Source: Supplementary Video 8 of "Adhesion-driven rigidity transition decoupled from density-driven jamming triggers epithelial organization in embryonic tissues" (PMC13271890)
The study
The authors vary cell density and cell-cell adhesion in the early zebrafish blastoderm and ask how each affects the tissue's material state and organization. One system is the explant: the blastoderm is cut off a high-stage embryo and kept in medium, where its outer enveloping layer heals around the deep cells.

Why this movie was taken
It is the control for explants in which a tricellular junction protein (Lsr or Marveld2a) is knocked down by morpholino. This explant comes from an embryo injected with a standard control morpholino. Magenta is α-catenin-citrine, marking cell membranes; green is dextran-647, injected into the interstitial fluid. Light-sheet 3D projections. Left panel: time-lapse, one stack every 20 min, clock from 0 to 200 min, corresponding to about 30% to 75% epiboly. Middle and right panels: rotating views of single fixed time points, 0 min and 140 min (about 60% epiboly); motion there is rotation, not time. Scale bars 100 µm.

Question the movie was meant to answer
How are the cells and the interstitial fluid arranged in a control explant, and does this change over time?

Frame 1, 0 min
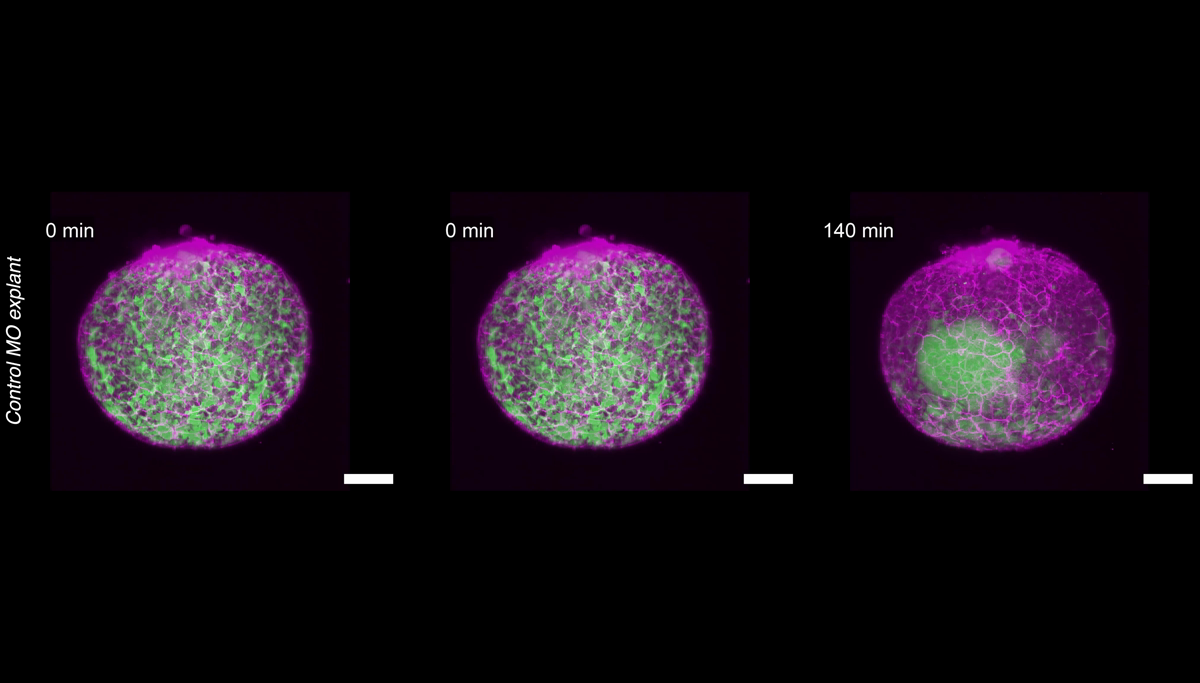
The zebrafish blastoderm explant is a ball of loosely packed deep cells, bathed in interstitial fluid and sealed inside an epithelium, the enveloping layer (EVL). Deep cells adhere through cadherin-catenin contacts, which α-catenin-citrine marks, while EVL tight junctions, known from other work, keep the fluid from leaking out. Dextran does not enter the cells, so it reports where that fluid lies. How fluid is shared out should depend on deep-cell adhesion, which pulls cells together and squeezes fluid from between them, and on how well tricellular contacts, where three cells meet, are sealed. This control keeps its tricellular proteins and so gives the reference for the knockdowns.

At about 30% epiboly the fluid is still dispersed through the tissue: dextran fills many small, irregular pockets, many about a cell wide and some apparently connected, between small dextran-free deep cells. Large polygonal α-catenin outlines over them are EVL junctions, and the smooth, dextran-free rim suggests the epithelium has closed. The dense α-catenin patch at one pole is probably where the cut edge healed. The same explant at 140 min instead holds one large fluid pocket, at a depth this single projection cannot give, with most of the remaining tissue poor in dextran, so fluid must relocate between these times; the time-lapse should show how.

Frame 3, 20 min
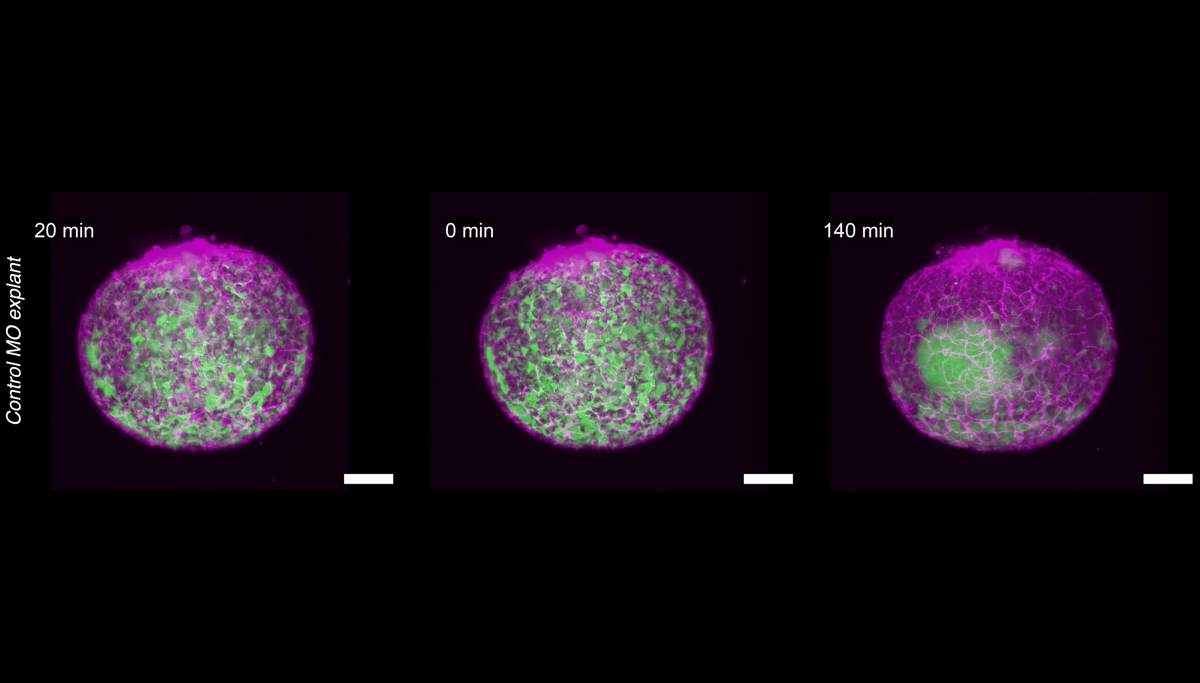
The deep cells have begun to close the gaps between them, and the interstitial fluid is becoming unevenly shared. Within 20 min many of the small dextran pockets have gone, most clearly near the presumed healed pole and along the flanks, where α-catenin-marked cells now lie with little dextran between them. Fluid persists through the middle and the opposite half, where some pockets are wider than before, including an elongated one near the explant's edge, away from the healed pole, but no single dominant cavity has formed.

Probably, growing cadherin-catenin contacts squeeze fluid out of narrow gaps, and it drains through connected spaces into wider ones, which take less pressure to keep open. Cell rearrangement could also carry pockets along. Leakage through the EVL could also dim the tissue, but the explant keeps its size and the remaining pockets stay bright, which favours redistribution; a projection cannot show that total fluid volume is conserved.

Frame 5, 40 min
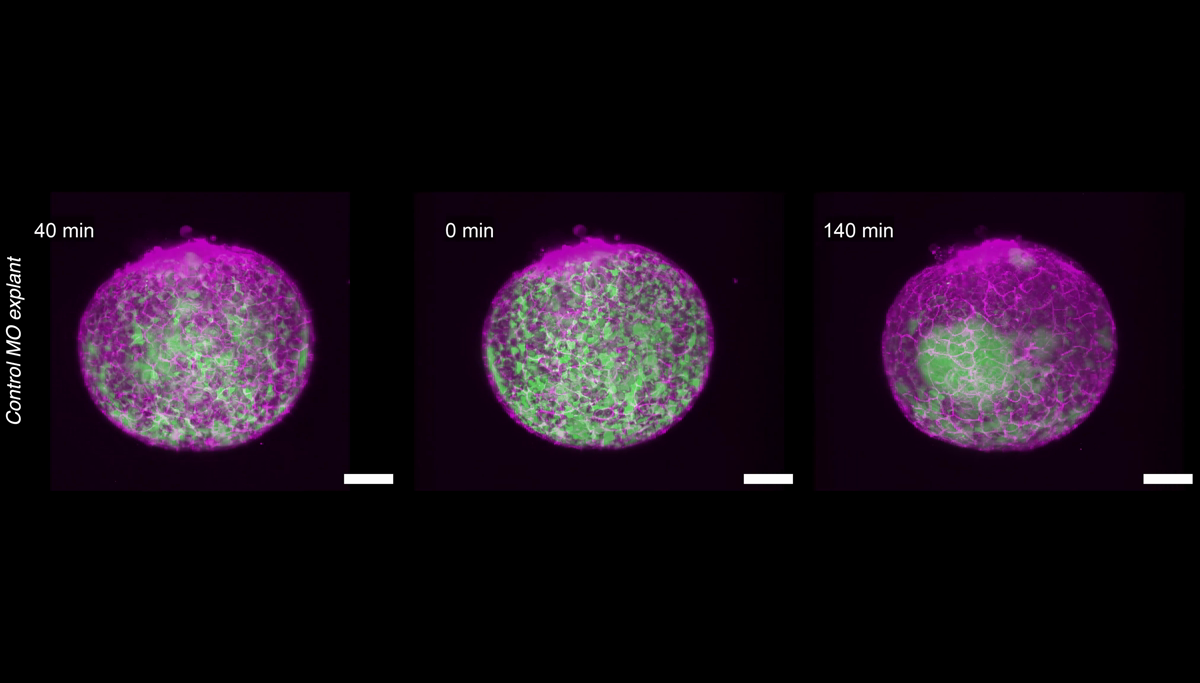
The deep cells continue to close up, and the interstitial fluid keeps retreating from the narrow spaces between them. In the time-lapse, the crisp dextran pockets of 20 min are fewer and smaller, and α-catenin-marked cells poor in dextran now cover more of the tissue near the presumed healed pole and along the flanks. The remaining dextran is a patchy, softer-edged signal through the middle and toward the opposite pole, still without a dominant cavity. The elongated pocket near the explant's edge has largely faded, so an early wide pocket need not become the final one; pockets probably exchange fluid, or are carried along by moving cells, before one wins. Beside the healed patch the reverse is happening: a hazy dextran spot has become a distinct, rounded pocket about 40 µm across, so fluid also gathers where the surrounding tissue is emptying.

The softer signal could be fluid lying deeper, blurred by overlying cells, or dextran spread through gaps too fine to resolve. Because the pockets are also dimmer, the earlier brightness argument against leakage is weaker, although the explant's outline shows no obvious shrinkage.

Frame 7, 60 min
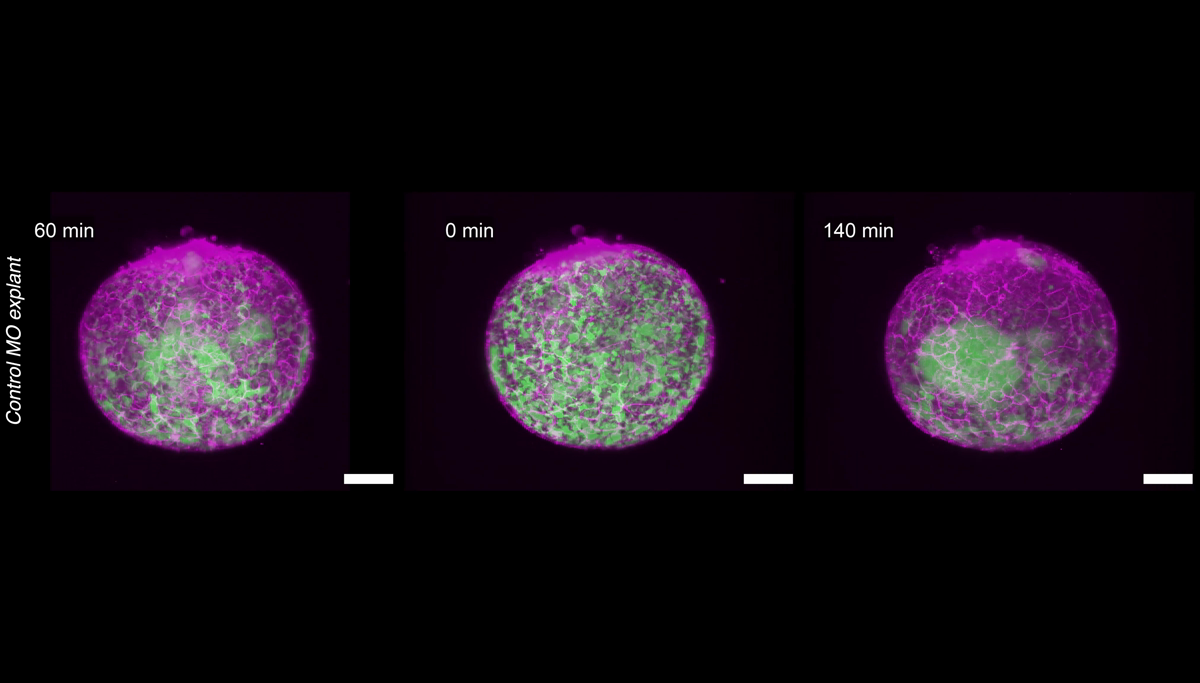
The interstitial fluid is now collecting into a few broad, interconnected pools instead of simply fading from the gaps. In the time-lapse, the diffuse dextran signal seen at 40 min has become larger, more continuous patches across the middle of the explant, several cells wide and still interrupted by α-catenin-marked cells. Toward the presumed healed pole and along the flanks, cells stay packed with little dextran between them, apart from the rounded pocket beside the healed patch, while small pockets persist near the opposite pole.

This resembles coarsening: as deep cells adhere more tightly, narrow gaps probably empty into wider ones, whose lower pressure lets them grow at their neighbours' expense. Deep cells moving out of the fluid-rich region could produce the same pattern, and 20-min sampling cannot separate the two. Dextran brightens again only within the pools, while its average over the whole explant does not recover; this fits gathering of dispersed fluid but does not exclude some leakage. No single rounded cavity has formed yet.

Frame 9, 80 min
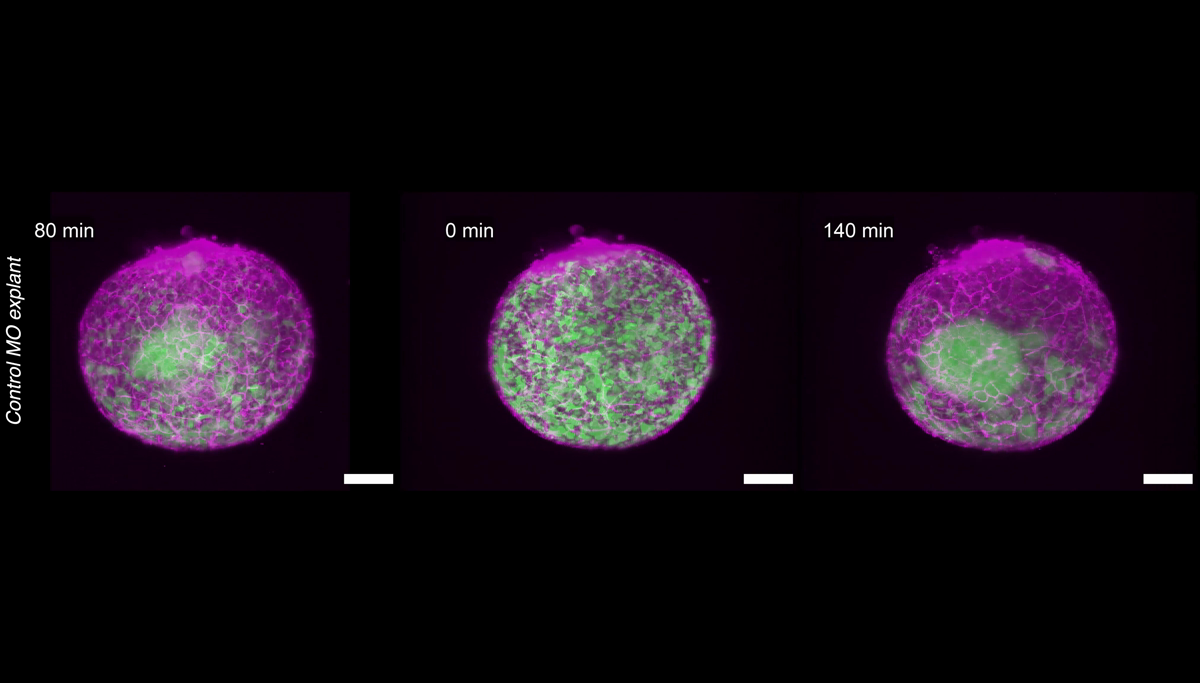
The interstitial fluid now has a clear winner: the broad, interconnected pools of 60 min have given way in the time-lapse to one dominant, compact pool just off the middle of the explant, roughly 150–200 µm across. The patch toward the opposite flank has dimmed and the one nearer the pole opposite the healed patch has largely gone, while α-catenin-marked cells with little dextran between them now occupy those places. Small pockets persist toward that pole, so drainage is incomplete.

EVL junctions cross the pool as a polygonal net, but a projection lays the surface over whatever lies beneath it. In the 140 min view, as the explant turns, the EVL outlines slide across the cavity while it stays near the middle, so that later cavity lies well inside the deep-cell mass; the pool at 80 min, at a similar site, probably does too. Losing the side pools as one dominates supports coarsening, by drainage or by fusion; 20-min steps cannot tell which. The pool's edge is still diffuse on one side.

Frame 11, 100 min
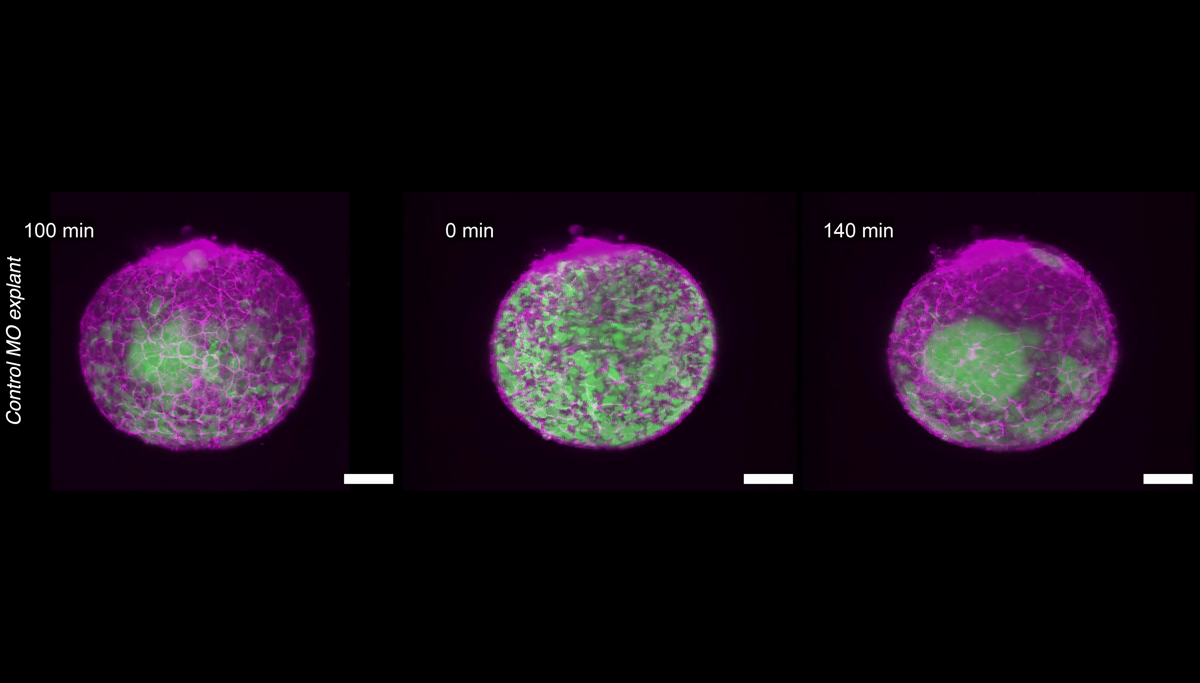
The dominant fluid pool is reorganizing rather than enlarging: its projected area is about the same as at 80 min, but fluid has gathered into a compact main body about 140 µm across. Its arm toward the opposite flank is thinner and interrupted by cells, yet still joined to the body, so the whole pool spans about 190 µm and has not become round. Cohesive deep cells that minimize their interface with fluid would draw such an arm in, much as surface tension rounds a droplet; cells migrating into the arm could also be cutting it off.

EVL junctions show as a clearer net of large polygons across the pool, consistent with an intact epithelium. Drainage is still incomplete: bright pockets near the pole opposite the healed patch have become softer, elongated patches, and dim dextran persists toward the opposite flank. Between the pool and the healed pole, a pocket outlined by α-catenin, small and dim at 80 min, has widened to about 25 by 40 µm, so fluid still gathers locally outside the main pool. It is separate from the older, rounded pocket beside the healed patch, which is little changed.

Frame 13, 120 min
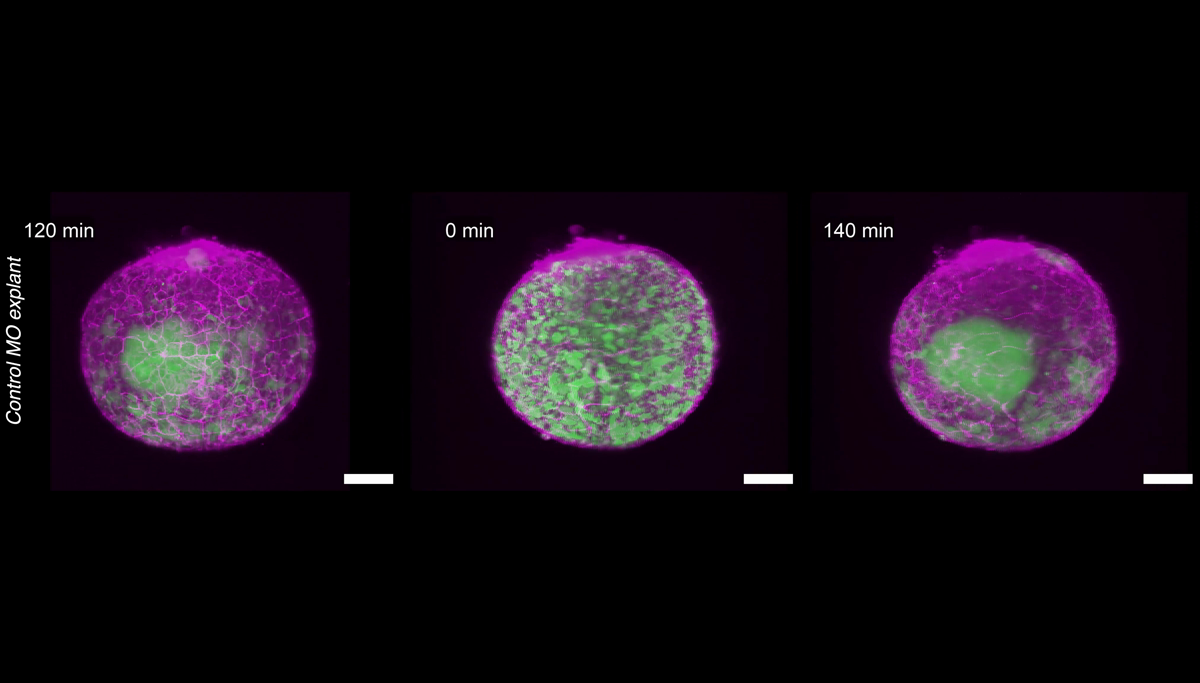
The dominant fluid pool is growing again, now as a cavity with a boundary. In the time-lapse it has widened to a little over 200 µm and its projected area has risen by about a quarter; its dextran signal is more even, and its edge toward the near flank is sharper. The arm is now part of a broader body. The tissue toward the opposite flank has lost more dextran, leaving only a dim patch among α-catenin-marked cells. Growth of the large pool while smaller ones fade is what coarsening predicts: cohesive deep cells probably keep closing their gaps, and the displaced fluid ends up where cells have already separated. Pool growth could also partly reflect fluid arriving from other depths, which a projection cannot exclude.

EVL junctions form an unbroken polygonal net over the explant, consistent with an epithelium that holds the fluid in. The α-catenin-outlined pocket of 100 min has lost most of its dextran, so that local collection was transient. The older pocket beside the healed patch and soft pockets near the opposite pole remain, so some fluid may be cut off from the main pool.

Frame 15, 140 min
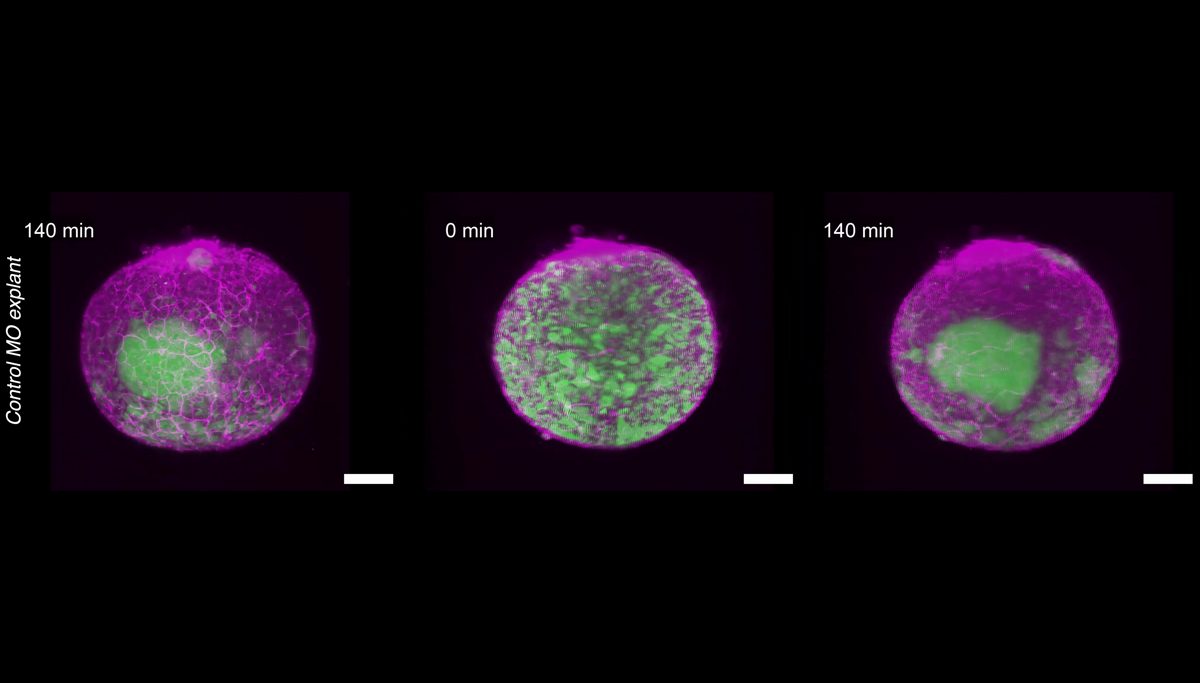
The deep-cell mass and the interstitial fluid have now largely separated, with most of the visible fluid in one cavity inside the deep-cell mass. In the time-lapse, the cavity grows only slightly, to about 210 µm across, but its dextran signal becomes more even and its edge more continuous, while the patch toward the opposite flank shrinks to a faint remnant. Cohesive deep cells that keep contact with one another and limit the surface they expose to fluid would produce such a compact cavity.

The rotating view of this same time point gives its depth. As the explant turns, EVL outlines that seemed to cap the cavity slide toward the rim while the cavity stays near the middle, separated from the explant's outline by roughly 70–90 µm of dextran-poor tissue in every view so far. It is therefore an internal lumen bordered by deep cells, like the fluid accumulations reported inside other zebrafish blastoderm explants (PMC5450835). Turned, it has blunt corners rather than a smooth round outline, so surface tension has not fully shaped it. Smaller pockets remain along the flank and toward the pole opposite the healed patch, so separation is incomplete.

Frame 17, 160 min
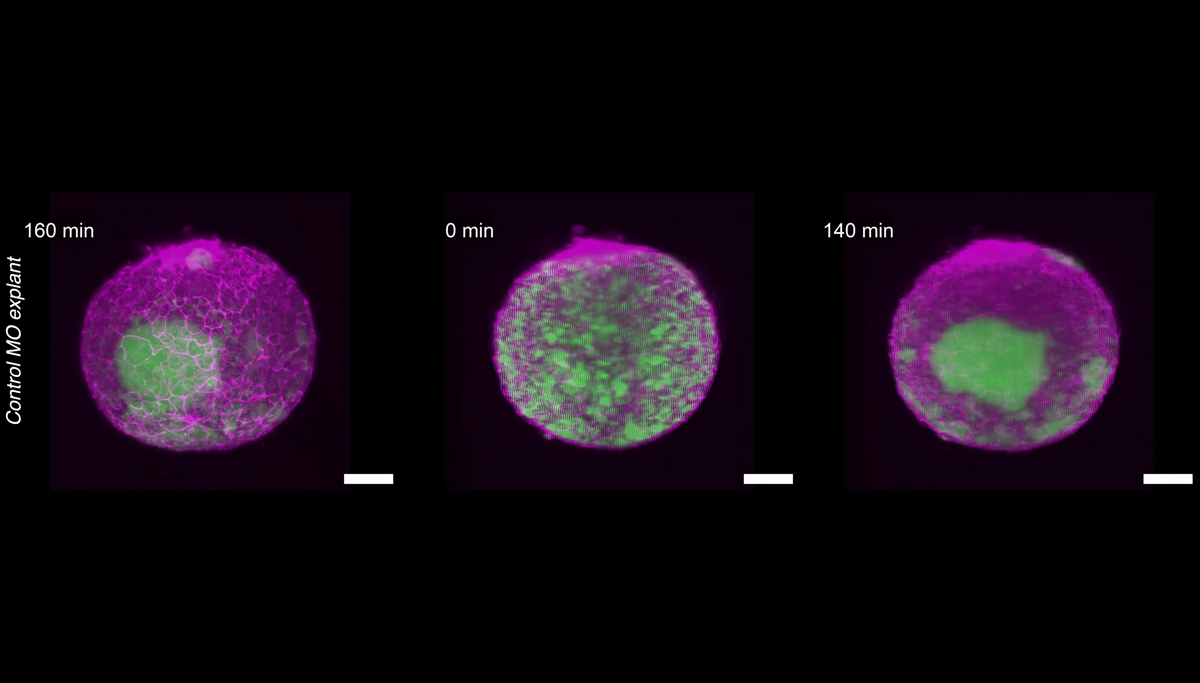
The internal fluid cavity is still growing slowly, so the separation of deep cells and fluid is well advanced but not yet steady. In the time-lapse its projected area rises by roughly 10–20% and its outline becomes more even: the side toward the opposite flank draws in, while the cavity extends toward the pole opposite the healed patch and is now about 200 µm across both ways. The faint dextran remnant toward the opposite flank has almost gone. Growth on one side with retraction on another suggests that cohesive deep cells still rearrange along the border while remaining gaps drain.

The cavity's dextran is paler, by about 14%, which could reflect bleaching, a small loss of dextran, or dilution; water entering through the EVL has been proposed for zebrafish blastoderm (PMC5450835) and would dilute dextran while enlarging the cavity. The unbroken EVL net and unchanged explant size give no sign of a large leak. The pocket beside the healed patch and soft dextran near the opposite pole remain, probably because tightly adhering cells have cut them off from the cavity.

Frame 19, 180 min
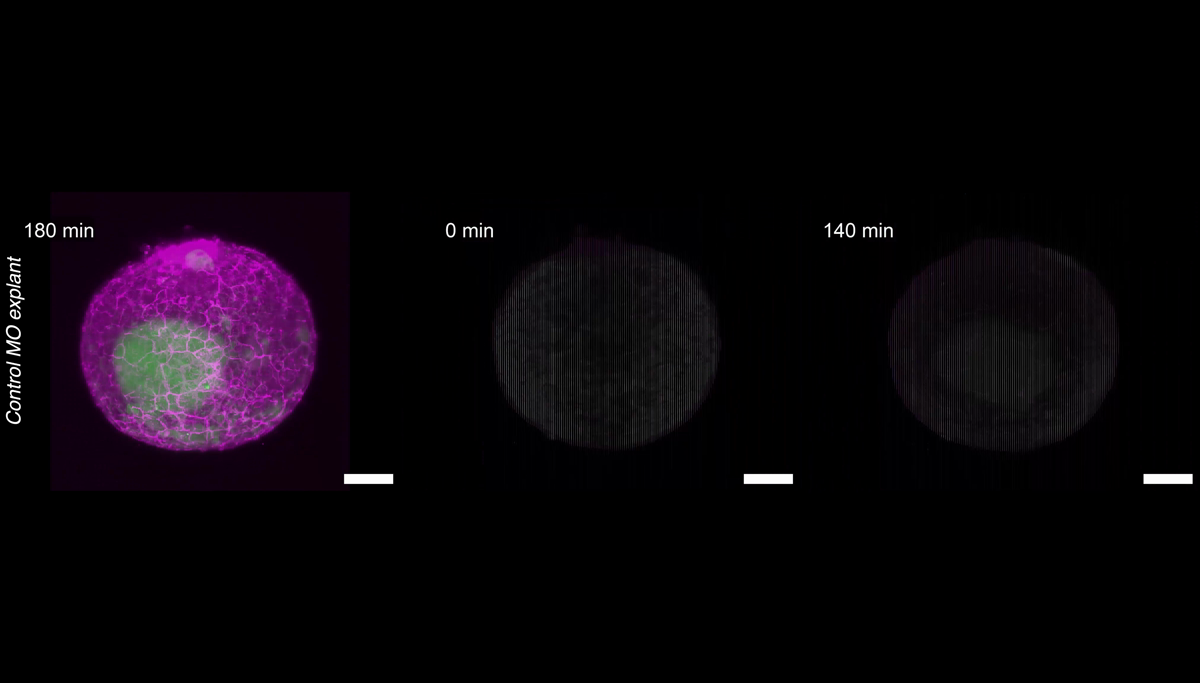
The separated state holds and the cavity still enlarges slowly: interstitial fluid stays in one internal lumen, and deep cells do not move back in to refill it. In the time-lapse the cavity is about 215–235 µm wide, slightly larger than at 160 min, and its border toward the healed pole is a smoother arc. Dextran toward the opposite pole has faded further, so a little more drainage is likely, together with slow relaxation of a cohesive cell-fluid boundary.

EVL junctions form an unbroken net over the explant. They stand out more because the dextran beneath is paler; α-catenin itself has not brightened, so there is no sign here of junctions maturing. Dextran has paled evenly across the cavity, by about 12%, and less in the pocket beside the healed patch. Uniform bleaching alone would fade both alike, so dilution of the growing cavity may contribute; a slow loss of dextran is also possible. With the explant's size unchanged, nothing indicates a large leak. That the pocket persists suggests it remains cut off from the cavity.

